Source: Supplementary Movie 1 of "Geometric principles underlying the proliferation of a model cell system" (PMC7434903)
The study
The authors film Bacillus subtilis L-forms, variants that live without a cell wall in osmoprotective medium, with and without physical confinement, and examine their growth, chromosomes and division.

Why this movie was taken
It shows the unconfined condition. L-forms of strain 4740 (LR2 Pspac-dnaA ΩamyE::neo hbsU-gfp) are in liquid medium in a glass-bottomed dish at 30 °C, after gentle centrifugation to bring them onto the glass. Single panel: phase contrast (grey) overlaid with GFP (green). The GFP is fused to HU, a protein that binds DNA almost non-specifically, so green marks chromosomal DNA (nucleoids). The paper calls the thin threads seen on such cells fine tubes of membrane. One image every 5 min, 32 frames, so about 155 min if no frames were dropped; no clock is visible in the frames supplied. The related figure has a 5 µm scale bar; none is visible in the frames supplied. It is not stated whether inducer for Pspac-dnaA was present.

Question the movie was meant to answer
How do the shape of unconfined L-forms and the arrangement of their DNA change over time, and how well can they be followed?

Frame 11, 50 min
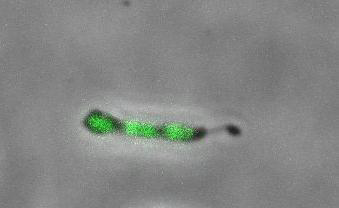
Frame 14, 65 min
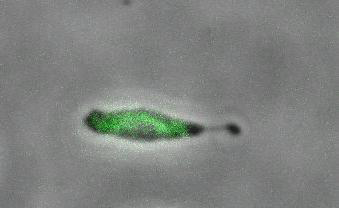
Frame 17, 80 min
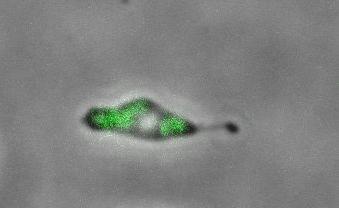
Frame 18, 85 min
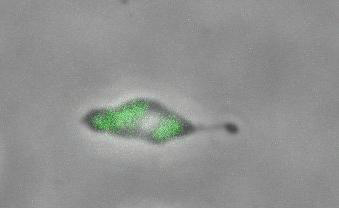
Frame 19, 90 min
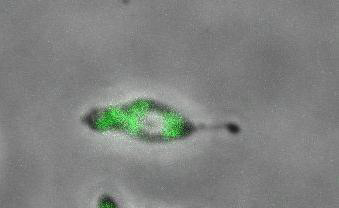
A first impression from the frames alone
The cell may be bowing because it lengthens between two nearly fixed ends. Seen: the rear pole stays in nearly the same place through the movie, and the tip bead barely moves. The front of the body does not advance. Between these ends the straight rod of 45-55 min becomes a bulge, then a sharp bend at 105 min and an arch at 110 min. By eye, the path along rear arm, bend lobe and front arm at 105 min is longer than the rod was at 50 min. Inference: the rear pole may be a second adhesion point besides the bead, and added membrane or volume between anchors may bow the cell sideways. The notes treat the bend as pinching and the bead as the main anchor. This would make bending a readout of growth where area and signal are unreliable. Thinning at constant volume, or tilt, could also lengthen the visible path.

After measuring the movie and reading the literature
Wall-less cell bows as its front retreats
In the one wall-less bacterium filmed, the rear end stays in one place while the middle bulges and bends, but the front of the body is not fixed: it pulls back by about 1.2 micrometres as the visible path through the cell gets only slightly longer.

One wall-less Bacillus subtilis cell (1 of 1) fills a thin tube, becomes a rod by 45-55 min, then bulges, bends and falls apart into lobes. The first reader proposed that it bows because it lengthens between two nearly fixed ends. The deciding tests (3D contour and volume, adhesion imaging, growth-blocked or unattached cells) cannot be run here, so cause remains inference.

Part of the observation is right. The rear pole hardly moves: SD 1.0 px over frames 10-24, close to the 0.8 px of a background speck, while a neighbouring cell wanders over 12 px. The bead drifts only about 6 px. Rear adhesion is plausible, because the dishes were centrifuged to adhere cells, but it is not shown, and a thin thread later extends behind that pole.

The other end of the body is not fixed. Its front reaches 204-207 px at 50-55 min and retreats to 190-191 px by 110 min under 8 of 8 definitions, widening the gap to the bead from 25 to 42 px. The body had room to advance and moved back. A thin membrane thread is unlikely to resist compression (inference), so bowing between clamped ends fits poorly.

Lengthening is nevertheless real in two dimensions. The path shows no significant trend over 50-100 min, but rises over 65-100 min (+0.14 ± 0.04 px/min, p = 0.01) and 65-110 min (+0.24 ± 0.05, p = 0.002). It is 132 and 129 px at 105 and 110 min, against 122 at 50 min. The end-to-end distance shortens in every window. Lengthening thus supplies about a third to a half of the growing path-minus-chord difference, and front retreat the rest. This supports the first reader in part and corrects my earlier view that the path stayed flat. The lower arm of the ring does not lengthen, and projected area rises by about a third, by growth or flattening.

A midline is also doubtful. At 75-95 and 110 min the middle is a ring round a bright centre, opening only near 100-105 min. Blurred lobes appear from 115 min, so part of the body probably lay out of focus.

The best reading is ordinary: a partly adhered L-form gaining membrane and volume leaves the rod shape, draws in its front and throws out lobes. The paper reports tube attachment, lost focus and excess surface as driver, and Fig. 1a shows this cell bowed at 100 min. The supplement text adds nothing on bowing. Buckling of end-adhered filaments is published for walled E. coli. None of 3 further movies offers a comparable cell. From one cell, bending should not be used as a readout of growth.

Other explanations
1. Compressive bowing by lengthening between two fixed ends (first reader). For: rear fixed, bead nearly fixed, path grows from 65 min and is 5-8% above the 50 min rod at 105-110 min. Against: the front had about 25 px of free space yet retreated in 8 of 8 definitions; a thin membrane thread is unlikely to carry compression (inference); the lower arm does not lengthen. About 15% as main cause. The weaker form, that lengthening contributes to the bend, is likely (about 60%) if the 2D path is taken at face value.
2. A middle lobe rises off the glass, so ring and arch are partly focus effects. For: bright centre, ring-open-ring switches within 5 min, blurred GFP lobes from 115 min. Against: two arms are in focus at 105 min. Probably contributes (about 60%); compatible with the best explanation.
3. Internal vacuole makes the hole. For: round and bright; vacuoles are reported in enlarged protoplasts (search listing only). Against: reshaped at 105 min and gone at 115 min. About 10%.
4. Thinning at constant volume. Against: projected area rises, but volume was not measured. About 5%.
5. Stage drift: below 5%. Flow moving free lobes cannot be excluded.

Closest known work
Nearest for the mechanism: PMC6274349 (opened by keyword). Filamentous E. coli buckle and loop when adhesion stops their ends slipping, scored as end-to-end distance over length. Same idea; differs in being walled, stiff filaments under flow. Left as new: only that one wall-less cell with a static rear pole bows while its front retreats.
PMC7434903 (source, opened by keyword): same cell, tube attachment, excess surface drives shape change; no end-fixation analysis found.
PMC4244569 (opened by keyword): L-form blebbing and tubulation linked to membrane synthesis; matched passages do not treat anchored bending.
PMC10963365 (opened by keyword): wall-less Gram-positive cells with excess membrane form buds, filaments, tethered daughters; no pinned-end bowing in the passages read.
PMC9961397 (opened by keyword): simulated membrane growth gives tubes or buds; no anchors in the passages read.
PMC5123018, PMC3603455, PMC7264237: search listing only, not opened. Mercier 2013 and Leaver 2009, the primary L-form papers, were not read.

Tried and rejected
My first claim that the path is flat while the cell bows: rejected after a check, since the path rises significantly in 6 of 8 windows tested (p from 0.04 to 0.002) and not in two (50-100 min p = 0.16; 70-100 min p = 0.05).
Front retreat as an artefact of the front definition: rejected, 8 of 8 definitions agree.
Automatic tether curvature and rear-thread extent: fits failed in many frames, not used.
Axisymmetric volume: invalid for a ring and inflated by GFP glow early, not used.
GFP in the bright centre: 8-15 against roughly 0-13 outside and 70-88 in bright parts of the cell; blur explains it equally well, so it does not separate lobe from vacuole.
Frame 8 path: bead merged with the body. Frame 20 drift: failed because of a passing object.
A path through the tip of the 105 min side lobe would be longer; I took that lobe to be a bud, which is a judgement.

